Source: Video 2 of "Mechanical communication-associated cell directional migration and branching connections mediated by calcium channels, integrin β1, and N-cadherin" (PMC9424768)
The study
The authors seed primary rat airway smooth muscle (ASM) cells on Matrigel hydrogel containing 0.5 mg/ml type I collagen, film them, and test which cell components matter for how cells interact mechanically at a distance.

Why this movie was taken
It compares cells with and without drugs acting on actomyosin. Four panels: top left, control (labelled ASM-Normal; DMSO in the paper); top right, ML-7 (myosin light chain kinase inhibitor, 20 µM); bottom left, labelled "Bledstain", taken to be blebbistatin (myosin II ATPase inhibitor, 20 or 25 µM; the paper gives both); bottom right, cytochalasin D (disrupts the actin cytoskeleton, 1 or 2 µM; the paper gives both). Greyscale transmitted-light images, no fluorescent marker, ×20 objective. One frame about every 0.5 h; the printed clock runs from 0.0 to 21.0 h. No scale bar visible in the frames seen.

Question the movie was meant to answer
How do cell shape, movement and arrangement on the hydrogel change over time in each of the four conditions, and do the conditions differ?

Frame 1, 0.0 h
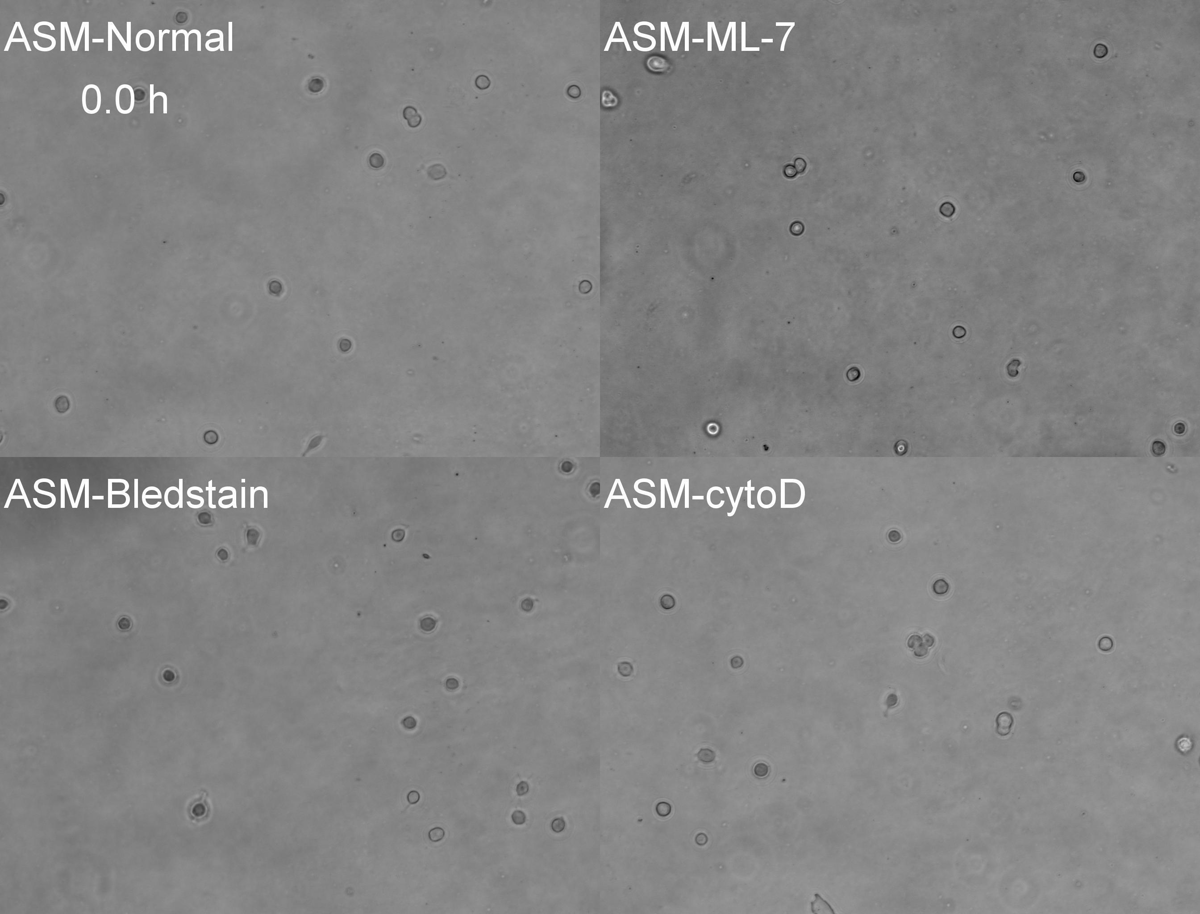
Airway smooth muscle cells are contractile cells, and here they have a soft, deformable matrix to pull on: Matrigel, rich in laminin, with type I collagen added. Normally such cells grip the matrix through integrins, push out protrusions by polymerising actin, and tense their actin bundles with myosin II. In other fibrous gels, that traction strains and aligns collagen, so a cell can feel a neighbour it does not touch. The drugs break this chain at different points: ML-7 limits the light-chain phosphorylation that activates myosin, blebbistatin blocks the motor itself, and cytochalasin D caps growing filament ends, disrupting both protrusion and the scaffold myosin pulls on.

At 0.0 h the cells in all four conditions are probably recently seeded and have barely begun to spread. Nearly all are round, with little or no visible protrusion, and sit several cell diameters apart, apart from a few touching pairs and a small clump under cytochalasin D. A spindle-shaped control cell at the field edge and a few cells with short projections, including some in the blebbistatin and cytochalasin D fields, have started to polarise. The populations look broadly alike, so no drug effect can be read yet. Collagen fibres are not resolved, so any matrix strain must be inferred from cell behaviour.

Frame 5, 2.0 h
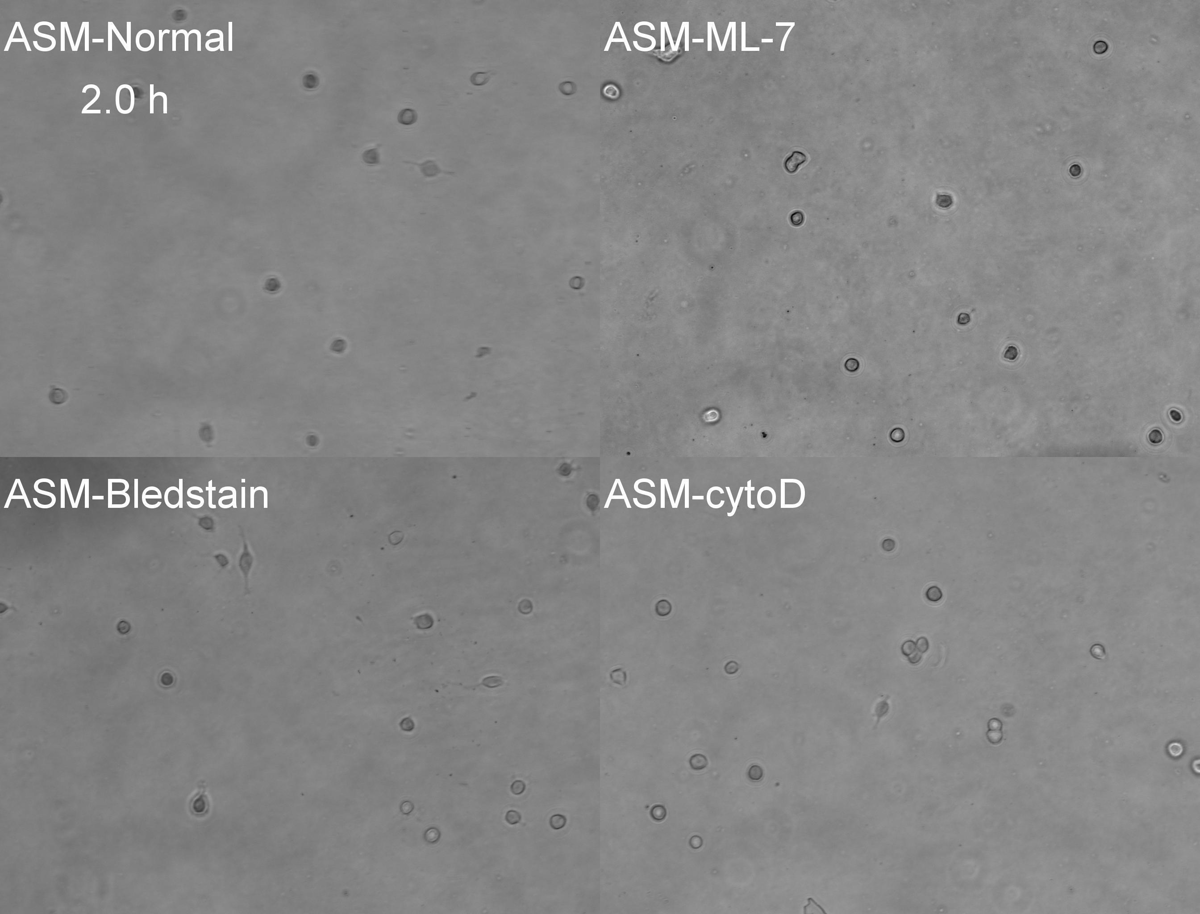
The cells are in the slow first phase of attachment: a few break symmetry and polarise, while most stay round and far apart. One control cell has extended thin processes from opposite ends, presumably by actin polymerisation anchored through integrins, whereas the spindle at the field edge has rounded up, so early polarity can also be lost.

The clearest elongation is under blebbistatin, where one cell has stretched step by step into a spindle. Another has moved two to three cell diameters, leaving a thin strand that runs back toward its starting point. Protrusion can run on actin assembly without much myosin II force, and in other cells blocking myosin II impairs rear retraction and leaves long tails. One strand is only suggestive.

ML-7 cells remain compact, with slight angularity and a touching pair that now looks like one dumbbell-shaped unit. Cytochalasin D cells also stay round, except one that has lengthened its short tail; its clump persists. With so few responders and most controls still round, roundness cannot yet be credited to a drug, and no distant cells visibly align.

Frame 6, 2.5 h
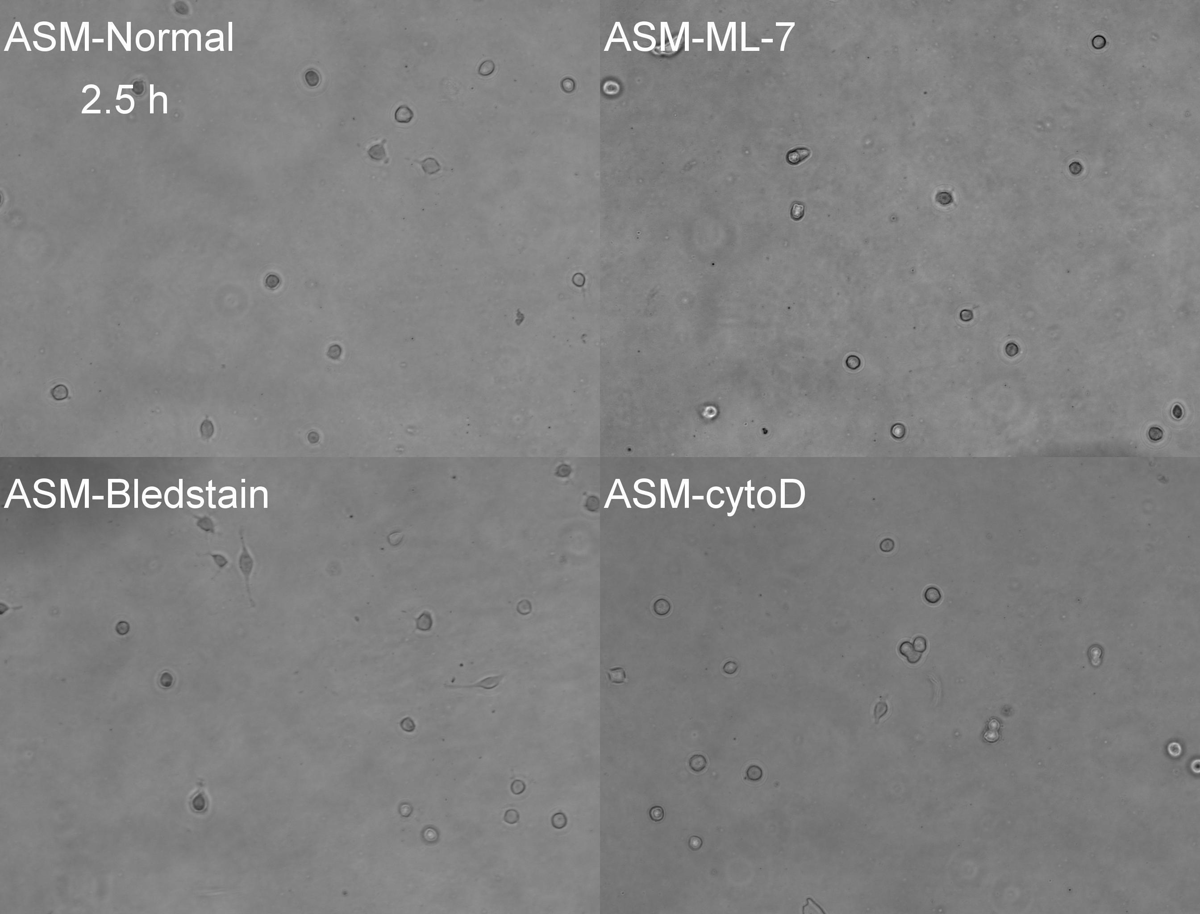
The cells are still testing their footing, and early protrusions prove reversible. The control cell that had sent out opposed processes has pulled them in to short stubs, while its neighbour has become angular with fine points. A new protrusion probably lasts only if its adhesions hold against actomyosin tension, so weak anchorage on this soft gel could explain the retraction.

Under blebbistatin, the spindle cell keeps its processes and lengthens one. That fits actin-driven extension with little myosin II pulling back, though two cells are no test. The thin trailing strand noted earlier is now a thicker process continuous with a tapered cell body, so it may be a protrusion rather than a tail left by failed retraction.

The ML-7 pair has turned but stays compact. Under cytochalasin D, one cell has become two-lobed, perhaps a large bleb, a division or an overlapping neighbour, and the tailed cell has not spread further. Most cells everywhere remain round and isolated.

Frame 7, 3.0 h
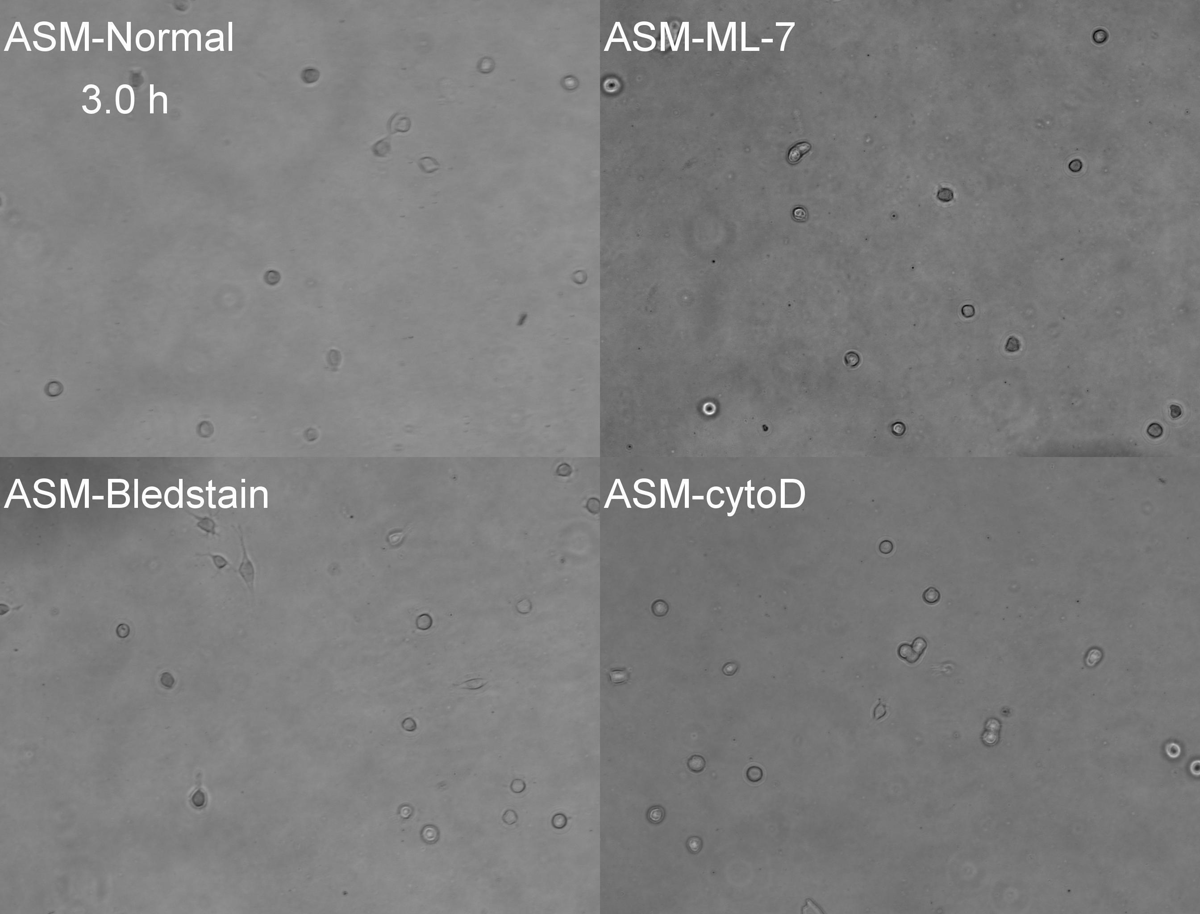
Control cells have made contact, the first clear sign of cells joining up without drug. The angular cell has met the pair that has touched since 0.0 h, whose two cells had come to overlap almost as one outline. Together they have closed a gap of about a cell diameter, the pair covering most of it, and a short process now seems to bridge them. A fine filopodium may have touched first and actomyosin then drawn the bodies together. Chance contact is as likely, and with so short a gap this says little about sensing through the matrix.

Under blebbistatin, both elongated cells shift their bodies along their own axis: the spindle moves toward one process, its opposite process trailing thinly, while the tapered cell moves into its long process. This supports that process being a leading protrusion, and suggests that translocation continues despite the drug.

ML-7 cells stay compact, one losing a fine projection as another turns angular. Under cytochalasin D, the two-lobed cell has merged into one oval, making completed division unlikely; a resorbed bleb or overlapping cells remain possible.

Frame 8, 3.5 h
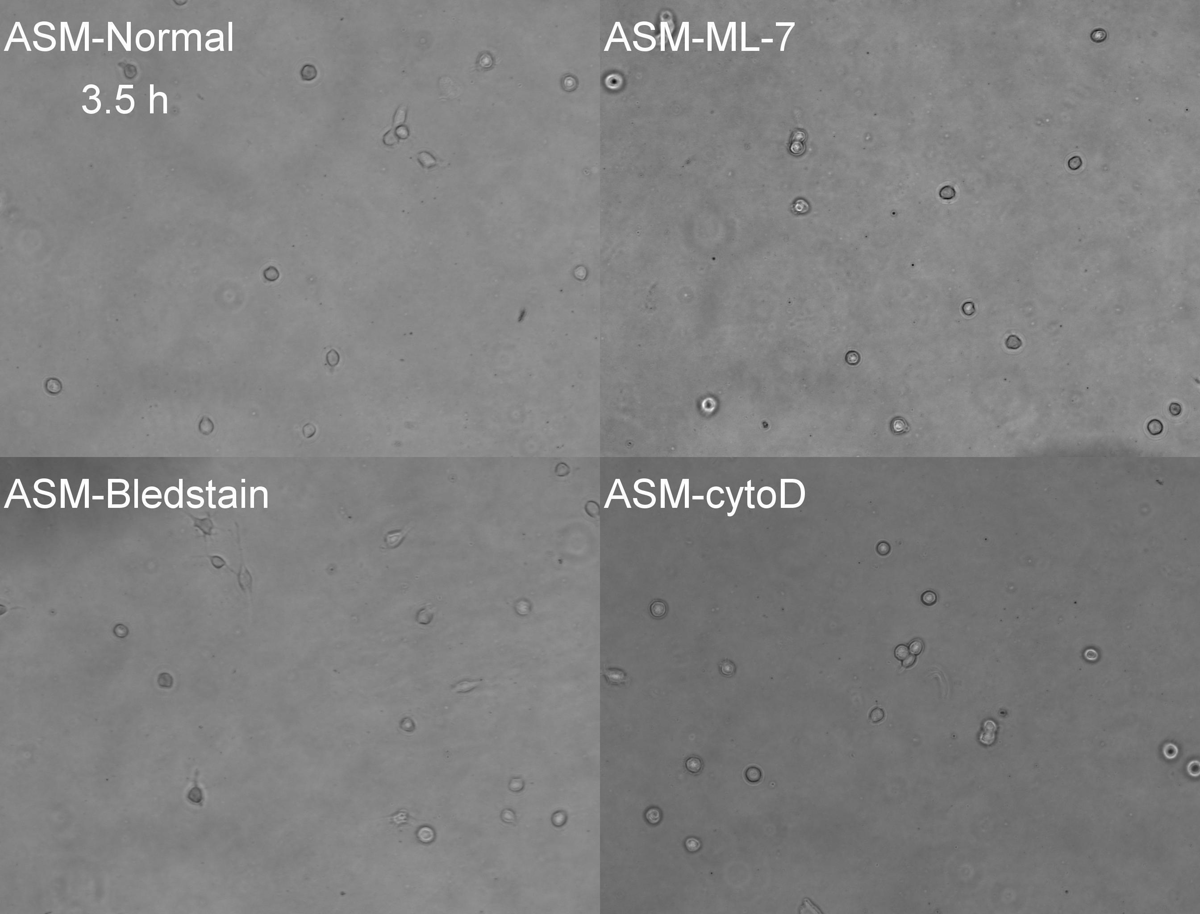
Protrusion is now spreading to more cells under blebbistatin. Previously round cells put out points, one becomes spiky on several sides, and the isolated spindle grows longer and broader. The earlier long spindle keeps shifting along its axis, its thin processes still extended. This fits actin assembly pushing the edge out while weakened myosin II offers little cortical resistance, though drug activity is not measured here.

Control cells also polarise while joined. The angular cell now sits tight against the former pair, whose two cells have come apart again: one stays round at the junction and the other elongates away from it, so the group is three cells. The nearby cell is now pointed at both ends. Contact has therefore lasted half an hour without stopping elongation.

ML-7 cells stay compact, and two angular ones have rounded up. That differs from blebbistatin although both target myosin II, so dose, off-target effects or attachment may matter. Under cytochalasin D, the tailed cell has withdrawn most of its tail and an oval cell has rounded, consistent with poorly sustained protrusions when filament growth is capped.

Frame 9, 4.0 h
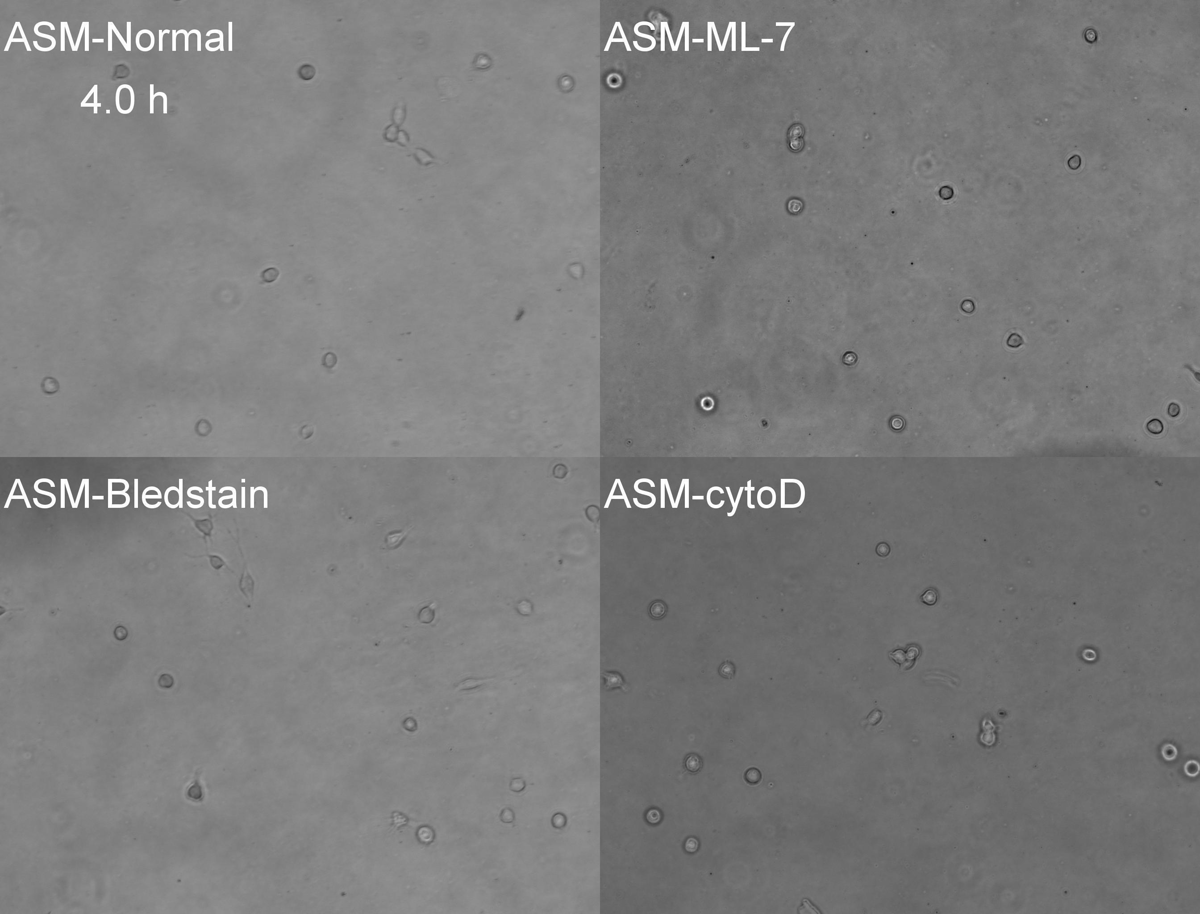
Control cells are building a small multicellular group. The bipolar cell beside the three joined cells has drawn closer, and its near tip now meets or almost meets them, making a four-cell chain. Contact through protrusions followed by actomyosin pulling would explain this, but starting so close, it does not require sensing through the matrix. The cell pointing away from the junction stays elongated.

Under blebbistatin, the isolated spindle becomes longer and more slender, and a rounder cell puts out a point. Protrusions are still withdrawn here: the long spindle shortens its leading process as its body advances, and a triangular cell loses much of its upper process. Residual myosin II, adhesion loss or actin disassembly could do this.

ML-7 cells remain compact, some angular again, though a cell with a tail now shows at the field edge. Under cytochalasin D, the formerly tailed cell elongates with short points and another turns angular, so shape change is limited, not abolished.

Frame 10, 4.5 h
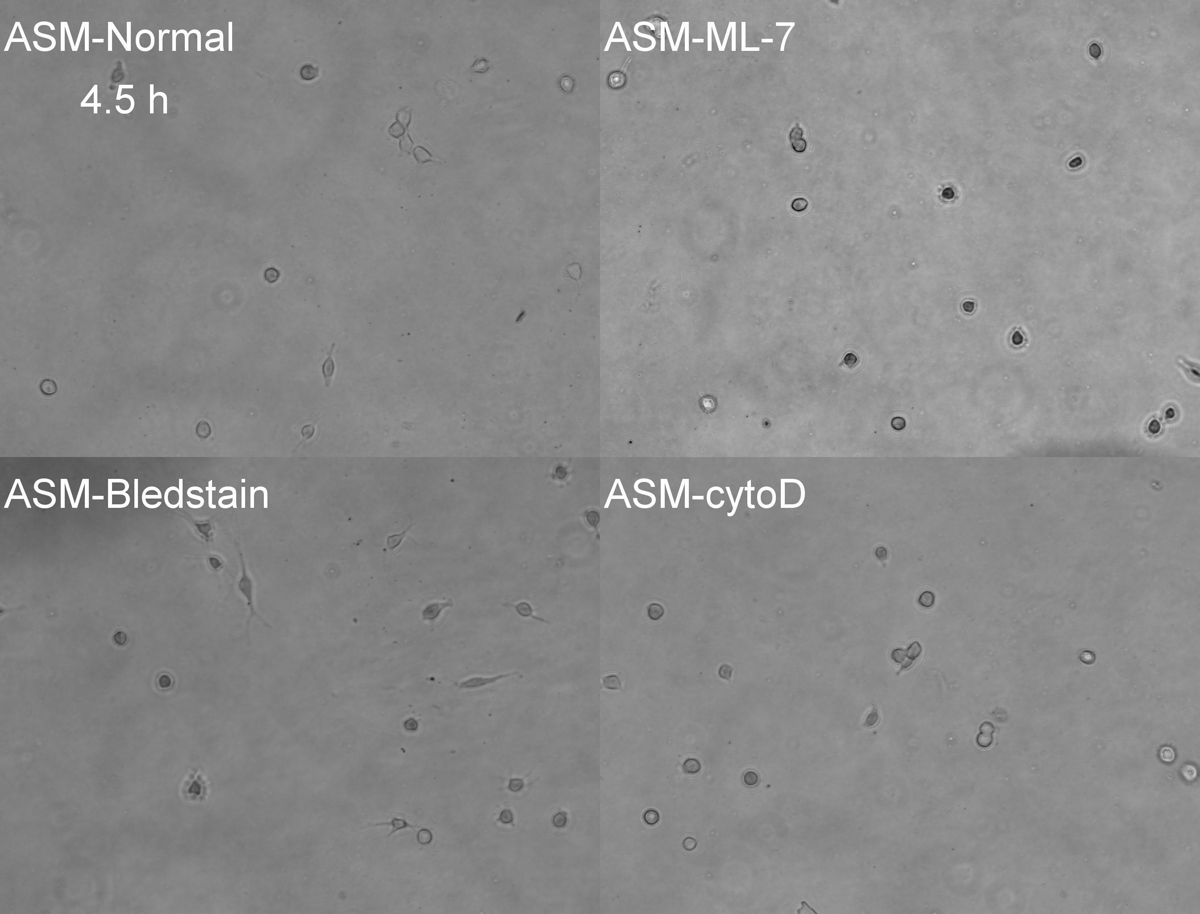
Polarisation is spreading under blebbistatin and in control. The long blebbistatin spindle now extends slender processes from both ends, two previously round or blunt cells have drawn out points, and the small spiky cell has grown branched processes, one reaching its round neighbour. Protrusion therefore continues with myosin II presumably inhibited; low contractility may also favour branching. In control, an isolated oval cell has become a bipolar spindle within half an hour, so solitary cells can polarise without contact. The small chain persists, and its outlying cell points away.

ML-7 cells no longer look uniformly compact: one has a short projection, the pair has a small tip, and several bodies carry an irregular fringe. This may be early spreading or blebbing, though a focus shift could have revealed existing edges. Two neighbours may now touch.

Under cytochalasin D, an angular cell has rounded again, and the clumped cells show smooth, rounded outlines, apart from one pointed member. This fits poorly sustained actin protrusion.

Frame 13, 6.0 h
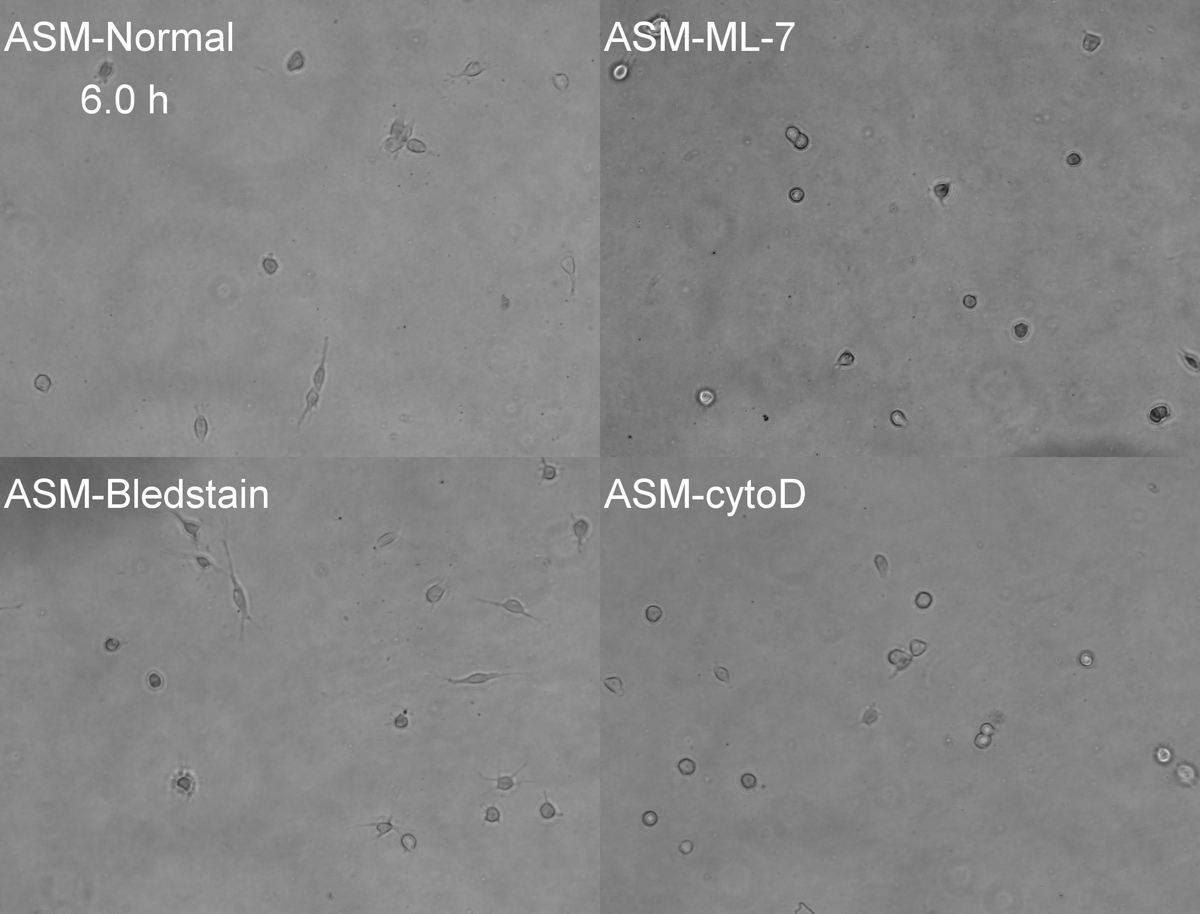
Control cells are now combining polarisation with directed movement. Below the bipolar spindle, a rounded cell first elongates toward it, then closes a gap of a cell diameter or two, and by 6.0 h the two form an end-to-end chain. Protrusion, adhesion and myosin-driven translocation could produce this. The shared axis would fit guidance by matrix strained by the spindle, but direct probing or chance could also explain one encounter. Another control cell has drawn out a long process, while the small chain has compacted.

ML-7 does not prevent joining: two close neighbours pull into a tight clump, mostly by 5.0 h. Other cells gain only short points, and the fringes fade, so they were not sustained spreading.

Under blebbistatin, several cells become multipolar or bipolar with thin processes, though two tapered cells shorten theirs. Cytochalasin D cells develop short points but barely travel; its tailed cell becomes blunter, suggesting that residual actin assembly supports only limited protrusion.

